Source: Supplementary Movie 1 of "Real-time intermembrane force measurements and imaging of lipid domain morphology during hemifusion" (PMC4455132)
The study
The authors built a surface forces apparatus with fluorescence imaging, to measure forces and membrane thickness while pressing two model lipid membranes together. There are no cells. Each curved mica surface carries a supported bilayer: an inner DPPE monolayer and an outer 1:1:1 DOPC, brain sphingomyelin and cholesterol monolayer with 1% Texas Red lipid, in calcium-containing buffer at room temperature.

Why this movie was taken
It follows a bilayer pair not previously compressed, put under high load without an initial low-load run. It is not a fluorescence image: the bright bands are white-light interference fringes (fringes of equal chromatic order, FECO) recorded through a spectrometer. Fringe position reports the mica-mica separation D, and fringe shape the profile of the facing surfaces. Drawn lines mark D = 0 (red), one bilayer thickness DB (yellow) and two bilayer thicknesses 2DB (white); DB is about 4.4 nm. Playback is 20 times real time; no clock or lateral scale is given.

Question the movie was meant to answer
How does the separation between the surfaces change over time and across the contact under high compression?

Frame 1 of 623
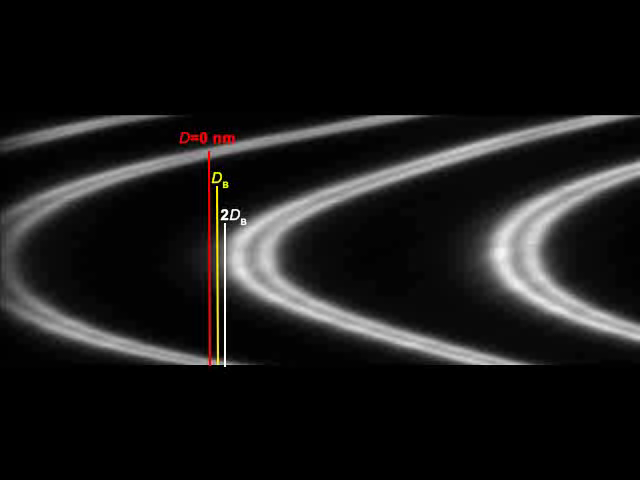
Two supported bilayers face each other across calcium-containing buffer, each a stripped-down model of a membrane about to fuse. The inner DPPE monolayer is expected to be gel-like and held firmly on mica. The outer DOPC, sphingomyelin and cholesterol monolayer is more mobile. In a related supported bilayer, ordered domains stand about 0.7 nm higher than disordered ones (PMC2705791).

Pressing the mica together should first squeeze out water until two intact bilayers touch, near 2DB. Membranes normally resist going further, because hydration repulsion keeps headgroups apart and hydrophobic tails stay buried. Enough load can thin and spread the outer monolayers, exposing tails that attract across the gap. In hemifusion the outer leaflets merge and are pushed aside, leaving the two DPPE monolayers as one shared bilayer, near DB. The experiment asks whether, how quickly and where across the contact this happens in a pair never compressed before.

For now the smooth, rounded profile shows curved surfaces not flattened by load, and nothing indicates hemifusion. Whether the bilayers already touch at their closest point is open: the fringe tip's first bright line lies about 7 nm beyond 2DB, while its leading edge sits almost on that line. Which part the lines refer to is not stated, so changes in separation are safer than absolute values. Each fringe is doubled probably because mica is birefringent, not because there are two separations.

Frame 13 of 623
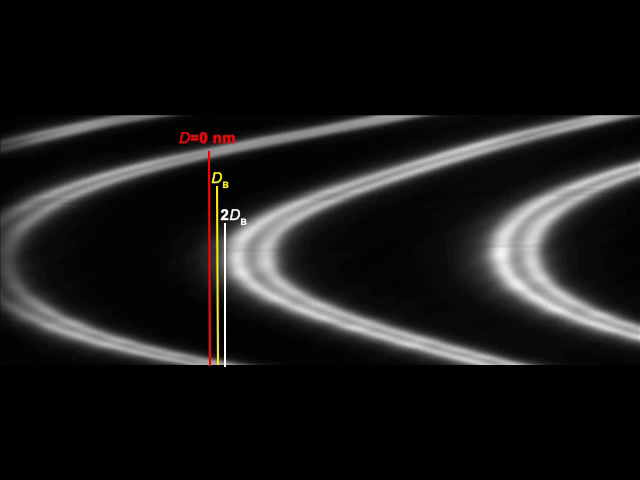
The two membranes hold their spacing: the closest point of the fringe moves by no more than a few tenths of a nanometre. The profile is still smoothly rounded, so the supporting surfaces have not flattened against each other and the outer monolayers show no sign of being thinned or displaced.

This steadiness suggests that the pair is not yet being driven together, or that the approach is still too slow to see here. It also gives a stable baseline, with little drift in separation. The surfaces make no spontaneous jump inward, so either the bilayers are still apart with too little attraction to close the gap unaided, or they already rest lightly on each other's repulsion at the closest point. A position held by the apparatus would look the same, so these frames cannot tell these cases apart.

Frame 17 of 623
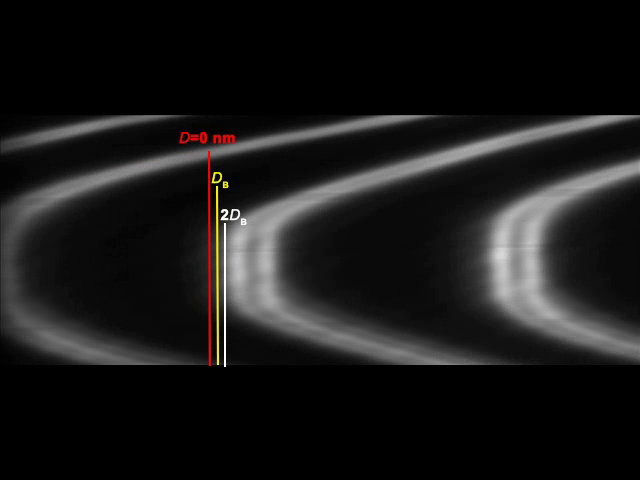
The pair is now being loaded, and the bilayers resist: the mica surfaces flatten against each other instead of coming closer. Within a few frames the rounded fringe tip has become a straight segment, so a broad central zone now has nearly uniform separation. That zone stands within about half a nanometre of the closest point seen before loading, so the outer monolayers show no sign of thinning or hemifusion.

Flattening at almost constant D means that something in the gap carries the load while the glue under the mica probably deforms. It also suggests that the closest points of the two membranes were already at this barrier, lightly touching or nearly so, before the load arrived. Hydrated headgroups and water draining slowly from between the bilayers are likely contributors. Any excess over 2DB could be trapped water, thicker ordered domains or a reference offset; the fringes alone cannot separate these. The blurred flanks probably reflect rapid movement around the contact during exposure.

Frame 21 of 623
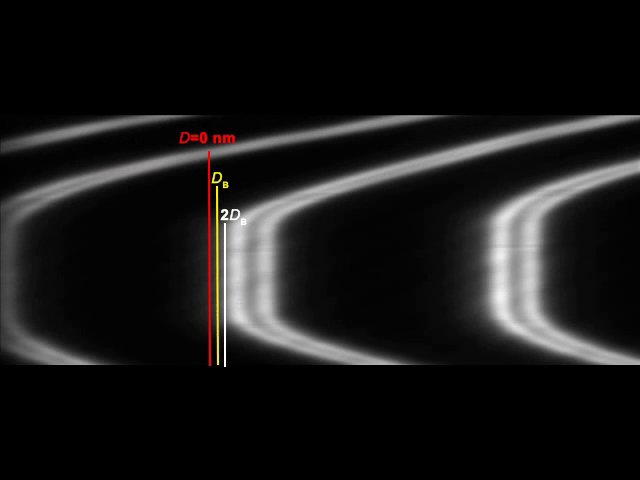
The load has now spread over a wider contact, and the bilayers still bear it without losing their outer monolayers. The flat central zone lengthened in one quick step, mostly toward one side, and its edges became sharp corners. The mica there has probably bent round a larger patch of nearly parallel membranes, with uneven deformation of the glue or a slight tilt accounting for the one-sided growth.

The flanks are now crisp, which supports the idea that their blur came from motion during loading and suggests that the surfaces have largely stopped moving.

Separation fell by perhaps a nanometre at most, close to what sharpening of the fringe could mimic. The fringe centre still lies beyond 2DB, although its inner edge is close to that line. Some water may have been squeezed out, but the straight profile shows no local step toward DB, so hemifusion has no visible starting point. Spreading the load over more area also limits the rise in pressure on the lipids.

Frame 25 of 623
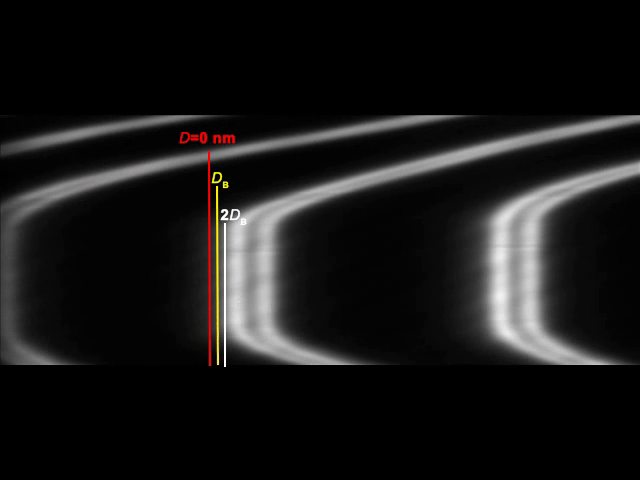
The contact has grown again under what is probably another increment of load, and both bilayers still hold their separation. The flat zone lengthened abruptly within about one frame and then stayed put. It again advanced on one side while the opposite edge barely moved, which supports tilt or uneven deformation of the glue beneath the mica.

The newly recruited strip of membrane lies at the same separation as the older contact, just beyond 2DB, with no visible slope between them. Water draining slowly from the gap should have left the new margin thicker or let the older centre keep thinning, so this weakens my suggestion that slow drainage carries much of the load. A stiff barrier, probably hydrated headgroups on tightly packed outer monolayers, fits better, though sub-nanometre thinning could hide within the fringe width. No part of the profile steps toward DB, so hemifusion has not visibly begun.

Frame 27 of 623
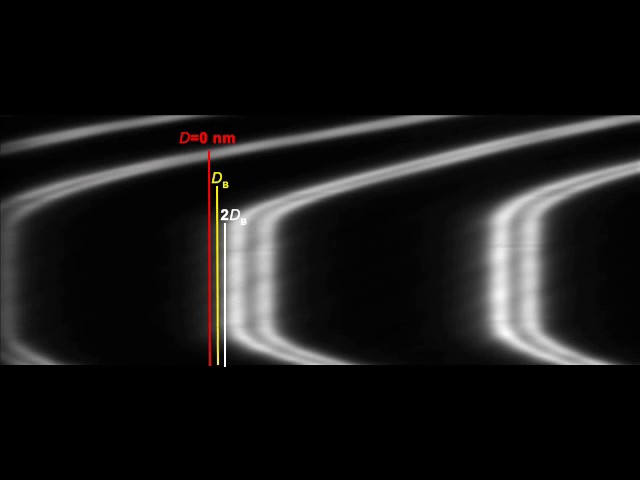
The bilayers hold their separation across the whole contact while the surfaces around it take one more small, abrupt push inward. The flat zone is unchanged to within about a tenth of a nanometre and no segment steps toward DB, so the outer monolayers show no sign of being displaced.

The change lies outside the contact. The flank beside the edge that had stayed still moves inward by roughly 1.5 nm, the flank on the side that advanced before moves in less, and the paired fringes look a little crisper. A small further increase in load, or the last step finishing with some tilt, would explain this. The contact itself grows very little.

A contact that keeps its thickness while its margins close fits the stiff, short-range barrier suggested before. Over this short interval, though, it cannot show whether the barrier is stable or only slow to fail. If hemifusion needs a rare local defect that exposes lipid tails, the membranes could wait like this under load before anything visible begins.

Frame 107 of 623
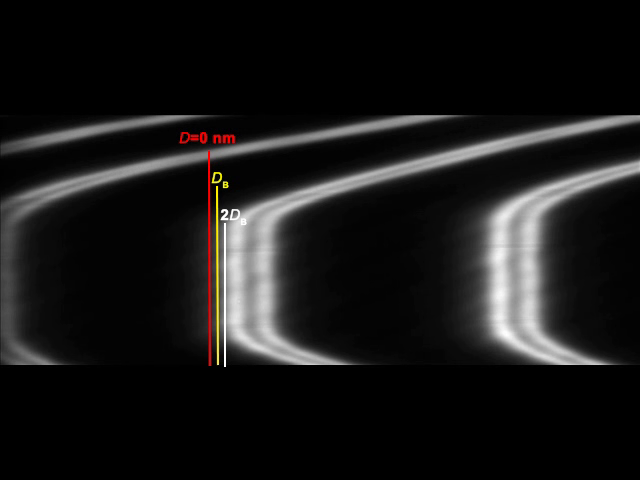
Most of the membrane contact withstands the load, but one small off-centre spot has begun to sag. There the fringe has crept inward by about 1 nm, slowly and continuously, while most of the contact has changed by no more than about 0.3 nm. The outer monolayers are not obviously lost anywhere, since this is well short of one bilayer thickness.

A local, gradual start points to a weak spot within the contact. Lipid there may be thinning and spreading, a pocket of trapped water may be leaking out, or a tiny thinner area may be growing while stiff mica smooths its outline into a shallow dent. These would look alike so far.

The supports have not fully settled either. The flank beside the recruited side drifts inward by one to two nanometres, whereas the opposite flank stays put, which suggests slow creep or tilt. No abrupt load step appears, but this drift means the pressure on the membranes may not be constant. Elsewhere the hold fits a barrier of tightly held hydration water and packed headgroups; ordered domains rich in sphingomyelin and cholesterol may stiffen it, though these fringes do not identify them.

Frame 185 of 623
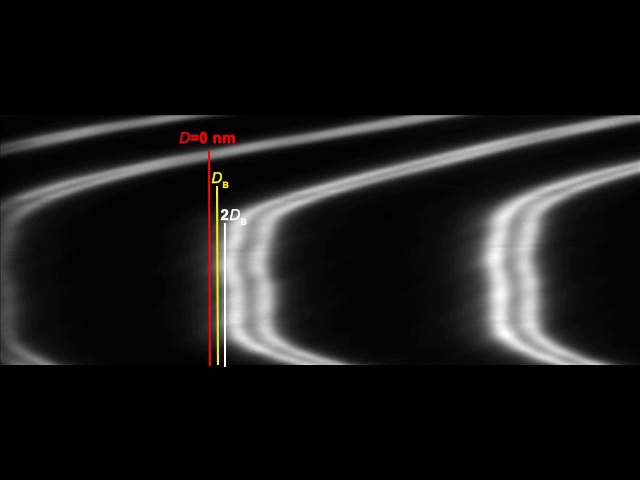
The membranes give way at the weak spot within the contact, probably the first clear sign of local hemifusion. The shallow dent deepens faster, with most of the drop inside about 30 frames near frame 140. It then stops at roughly 3 nm of total loss and broadens instead. The thinned patch now covers about a third of the contact, extending more toward the nearer contact edge. All the paired fringes bend together and most of the other half stays at its old separation, so the loss is local.

A patch that drops, stops at a set depth and then widens has the signature of nucleation: a new, thinner state forms at a defect and grows into the old one. Outer-monolayer lipid being pushed sideways, exposing tails that attract across the gap, would do this. The loss falls short of the roughly 4.4 nm expected if both outer monolayers left completely, so lipid may remain, or the true spacing differs from the scale. A film of trapped water breaking through at one spot could also nucleate and spread.

The flanks move by only about a nanometre and without a jump, so no sudden load step triggered it. Failure after a delay fits a rare defect, although a weak spot that thinned slowly beforehand fits as well. A thinner disordered domain might mark it, but fringes cannot identify it.

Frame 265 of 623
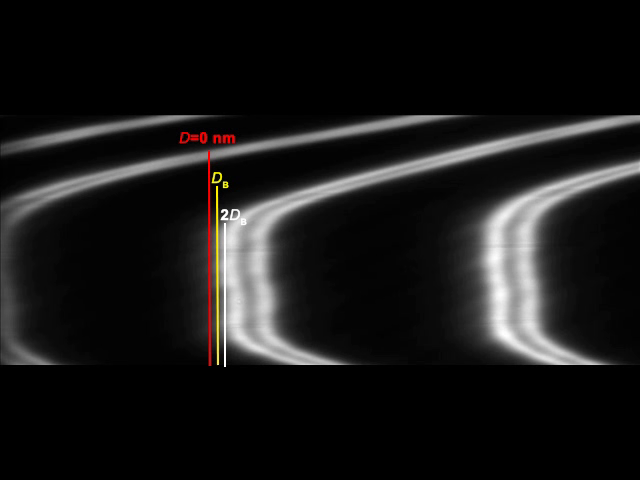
The thinned state spreads sideways through the contact at nearly constant depth, as expected if outer-monolayer lipid is pushed away from an initial weak spot. The original patch loses almost nothing more, while its boundary sweeps toward the nearer contact edge, where the membranes lose over 2 nm until that stretch nearly lines up with the patch. About half of the contact has now converted.

The boundary with the other half also advances, but two to three times more slowly, covering roughly one twentieth of the contact. Its slope is a little gentler, and the membranes ahead of it keep their full separation. Two coexisting thicknesses with a moving boundary between them indicate that one state is replacing another; a film thinning evenly would not look like this.

The flank beside the lagging half creeps inward by about a nanometre and the other hardly moves, with no sudden load step. The unequal speeds suggest that displaced lipid escapes more easily toward the nearer edge, while viscous drag or a stiffer, perhaps ordered, region resists spread the other way. Trapped water draining toward that edge could look similar, so hemifusion remains an inference.

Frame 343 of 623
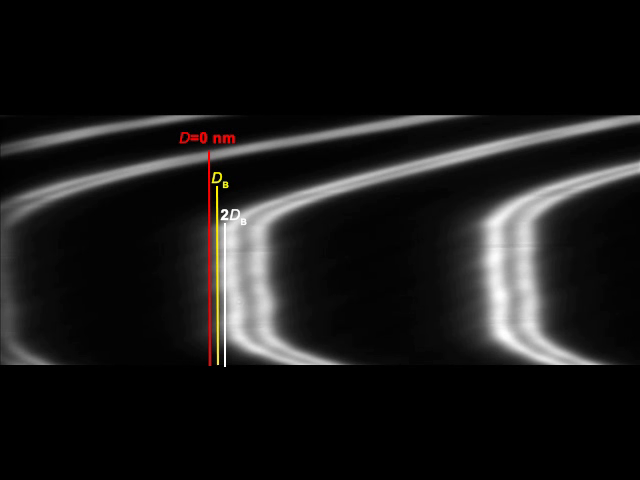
The thinned state reaches the nearer edge of the contact and keeps pushing slowly into the half that had resisted. Near that edge the membranes lose almost 2 nm, which completes their conversion, and the rounded margin becomes a sharp corner. Conversion is then confined to the other boundary, which advances by about another twentieth of the contact. Close to three fifths of the contact is now thin.

The loss in the lagging half is about a nanometre and is confined to the strip just beside the boundary; its outer part does not change. The slope between the two thicknesses is no broader than before. A moving front of fixed width therefore explains the change, whereas gradual levelling would thin the whole lagging half. The front looks smooth probably because stiff mica cannot follow a nanometre step, so its true edge may be much sharper.

Slow, steady advance fits lipid of the outer monolayers draining sideways against strong drag as the merged region grows, and so keeps local hemifusion the likelier reading. Squeeze-out of a confined water film could also advance as a front. The flank beside the lagging half creeps inward by about 1.5 nm and the opposite one drifts very slightly outward, hinting at a slow tilt, with no sudden load step.

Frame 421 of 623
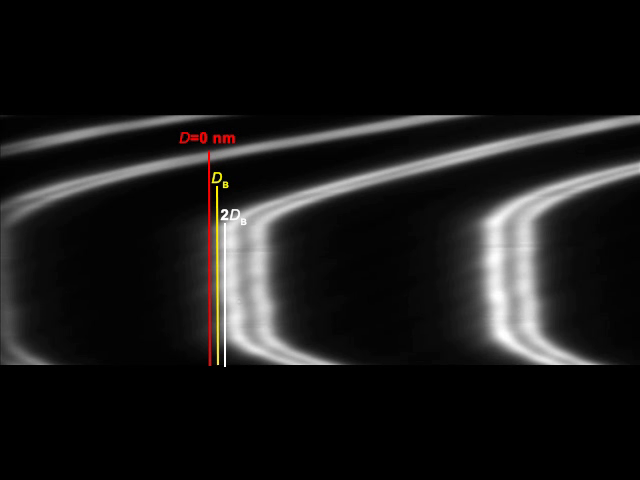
The thinner state keeps advancing into the lagging half of the contact as a slow front. The strip of membrane at the boundary loses about a nanometre, the outermost part still keeps its original separation, and the already converted side does not change at all. The boundary moves by roughly 7% of the contact and keeps its width, so about 70% of the contact is now converted.

A steady front between two fixed thicknesses means that each is locally stable and that the change happens at their border. That is how a merged, outer-monolayer-depleted region should grow, with the rate set by how fast displaced lipid drains away. Repulsion carrying a film toward one balanced thickness would instead thin the whole lagging half together. A discrete layer of trapped water expelled at its edge could still behave alike, and the fringes cannot tell lipid from water.

Outside the contact, the flank beside the lagging half moves inward by about 1.5 nm while the opposite flank drifts outward by about a nanometre. The surfaces are probably tilting slowly as the converted side settles or the glue creeps, which may raise pressure on the remaining thick strip.

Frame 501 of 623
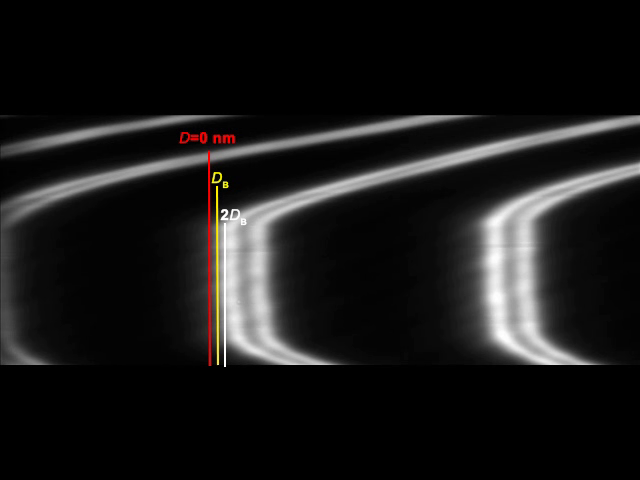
The front has carried the thinner state through about 80% of the contact, leaving a narrow thick strip beside the far edge. The membranes at the boundary lose about another nanometre, the converted side holds exactly, and the profile looks nearly straight mainly because so little thick contact remains. The difference is that the strip has now started to thin ahead of the front, by several tenths of a nanometre toward the contact edge.

That early sag may mean that the last thick membranes are being undermined from both sides, with lipid or water able to escape across the short distance to the far edge as well. It may also reflect stiff mica bending less sharply over a narrow strip.

The supports are tilting: the flank beside the strip drifts inward by about 1.5 to 3 nm, while the opposite flank moves outward by 1 to 2 nm, with no sudden jump. This slow rocking could be a response to one side having thinned first, or creep of the glue that adds load to the strip. The steady conversion of one thickness into another still favours displacement of the outer monolayers, without proving that they have merged.

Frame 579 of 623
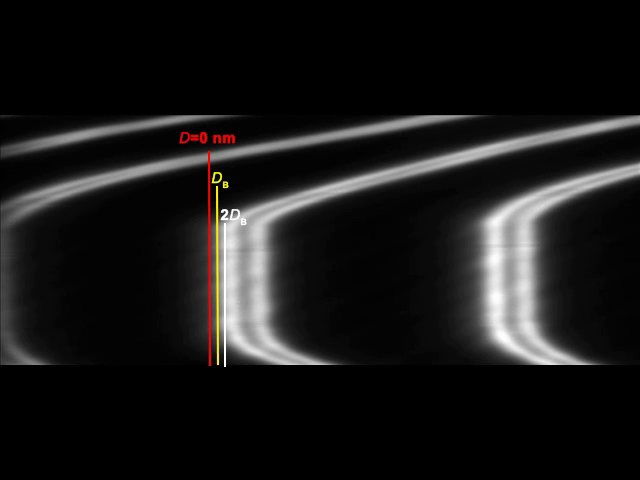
The last thick strip of membrane gives way, so the whole contact has now taken on the thinner state. Next to the far edge the membranes lose about 1.5 nm, most of it before frame 565, while the side that converted earlier does not change. The strip drops across its whole width at once, and faster than the front had been moving, so its two margins probably met or its narrow span let lipid or water escape quickly.

The flat zone is now even because it has been converted from end to end, at a loss of roughly 3 nm everywhere. A plateau this broad cannot be a few small hemifused spots averaged out by the mica: either the outer monolayers have been largely displaced throughout, or a similar thickness of trapped material has been expelled. The first is the likelier end of a front that began at one weak spot, though the loss is smaller than two complete outer monolayers should give.

The flank beyond the far edge continues to close by about a nanometre and the opposite one opens slightly, so slow tilt or creep continues around a contact that has finished changing except at its far corner.

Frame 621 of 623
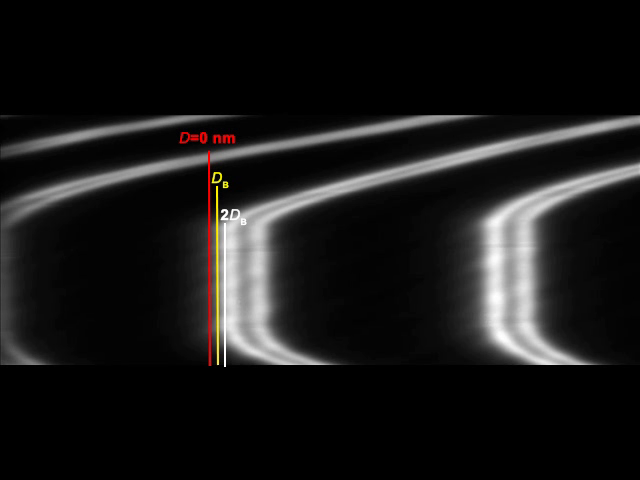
The converted contact is stable under load, and only its far corner still moves. Across most of the flat zone the separation changes by less than about a tenth of a nanometre, so the thinner state resists further compression. At the far edge, where conversion ended last, the membranes settle by another half to one nanometre. The flank beyond it keeps creeping inward at about the earlier rate, with the opposite flank opening slightly, so the supports have not come to rest.

The halt after a loss of about 3 nm implies a new stiff barrier. If the outer monolayers have gone, the firmly held DPPE monolayers now in contact would supply it; if only water left, hydrated headgroups would.

Over the whole movie, the contact flattened in quick steps, one weak spot sagged and then gave way, and a thinner state of nearly fixed depth spread from it to both edges. Nucleation and growth across the entire contact fit slow, widespread hemifusion better than even squeezing. The fringes alone do not prove it, because the final thickness relative to DB depends on which part of the broad fringe is read: its leading edge ends close to DB, its first bright line several nanometres beyond.

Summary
Two supported bilayers are pressed together across buffer. Their hydrated outer monolayers resist closing; hemifusion would require those monolayers to merge and move aside, leaving one shared bilayer at DB. No clock is given, so times are frame numbers.

The pair kept its spacing through frame 13. Loading then flattened the contact at nearly constant separation by frame 17, and the contact widened in quick steps at frames 21 and 25, mostly toward one side, with a last small push at frame 27. Most of the contact then held, but an off-centre spot sagged by about 1 nm by frame 107. It gave way quickly between about frames 125 and 155, stopping at roughly 3 nm of loss. From there the thinner state spread as two fronts. One reached the nearer edge around frame 300. The other crossed the remaining half slowly, so about 32% of the contact was converted at frame 185, 52% at 265, 62% at 343, 71% at 421 and 80% at 501. The last strip collapsed by about frame 560. The contact was then even and stable except at its far corner, while the supports still tilted slowly. Outer-monolayer displacement, probably hemifusion, explains this best; expulsion of trapped water remains possible.

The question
The movie answers clearly how the separation changed. It barely changed during flattening (frames 1 to 25). It then fell by about 3 to 4 nm at every point of the contact, but at different times: first at one spot, then outward from it, and last at the far edge (frames 107 to 579). Ahead of the front the old thickness mostly persisted, and behind it the new one held, so two thicknesses coexisted.

What the membranes did is less certain. Two whole outer monolayers should account for about 4.4 nm. The absolute reading depends on the part of the doubled, broad fringe that is used: its leading edge goes from near 2DB to near DB, while its first bright line goes from about 7 to about 4 nm beyond 2DB. The pattern and the first reading favour hemifusion across the contact; the second leaves it open.

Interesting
First, conversion began near the original closest approach, whereas the part recruited later went last (frames 1, 107, 579). Contact age or higher local pressure may favour failure, or a weak domain may lie there by chance. I am fairly sure of the position and unsure of the cause. Repeated approaches at fresh spots, with Texas Red imaged simultaneously, would separate these.

Second, the spot sagged slowly before it failed, without a sudden load step (frames 27 to 155). This suggests local preparation, perhaps lipid rearrangement, before a defect opens. Slow drainage or the creeping supports could also set the delay. My confidence is moderate. Waiting times measured over many contacts at fixed, recorded loads should shorten with pressure if a defect barrier sets the delay.

Third, the front moved two to three times faster toward the nearer edge than into the other half, where it crept on at nearly steady speed for some 300 frames (frames 185 to 501). Drag on escaping lipid, or ordered domains ahead of it, could set the pace. In a companion fluorescence recording of this study, a dark ordered gap in the contact closes over about seven minutes as brighter disordered lipid replaces it. Ordered domains stand only about 0.7 nm above disordered ones in a related supported bilayer (PMC2705791), so swapping phases in both membranes could supply only part of the 3 nm. Confidence in the front is high, in its cause low. Tracking fluorescent lipid and a water-soluble dye, with a fluid DOPC-only outer monolayer for comparison, could show what leaves.

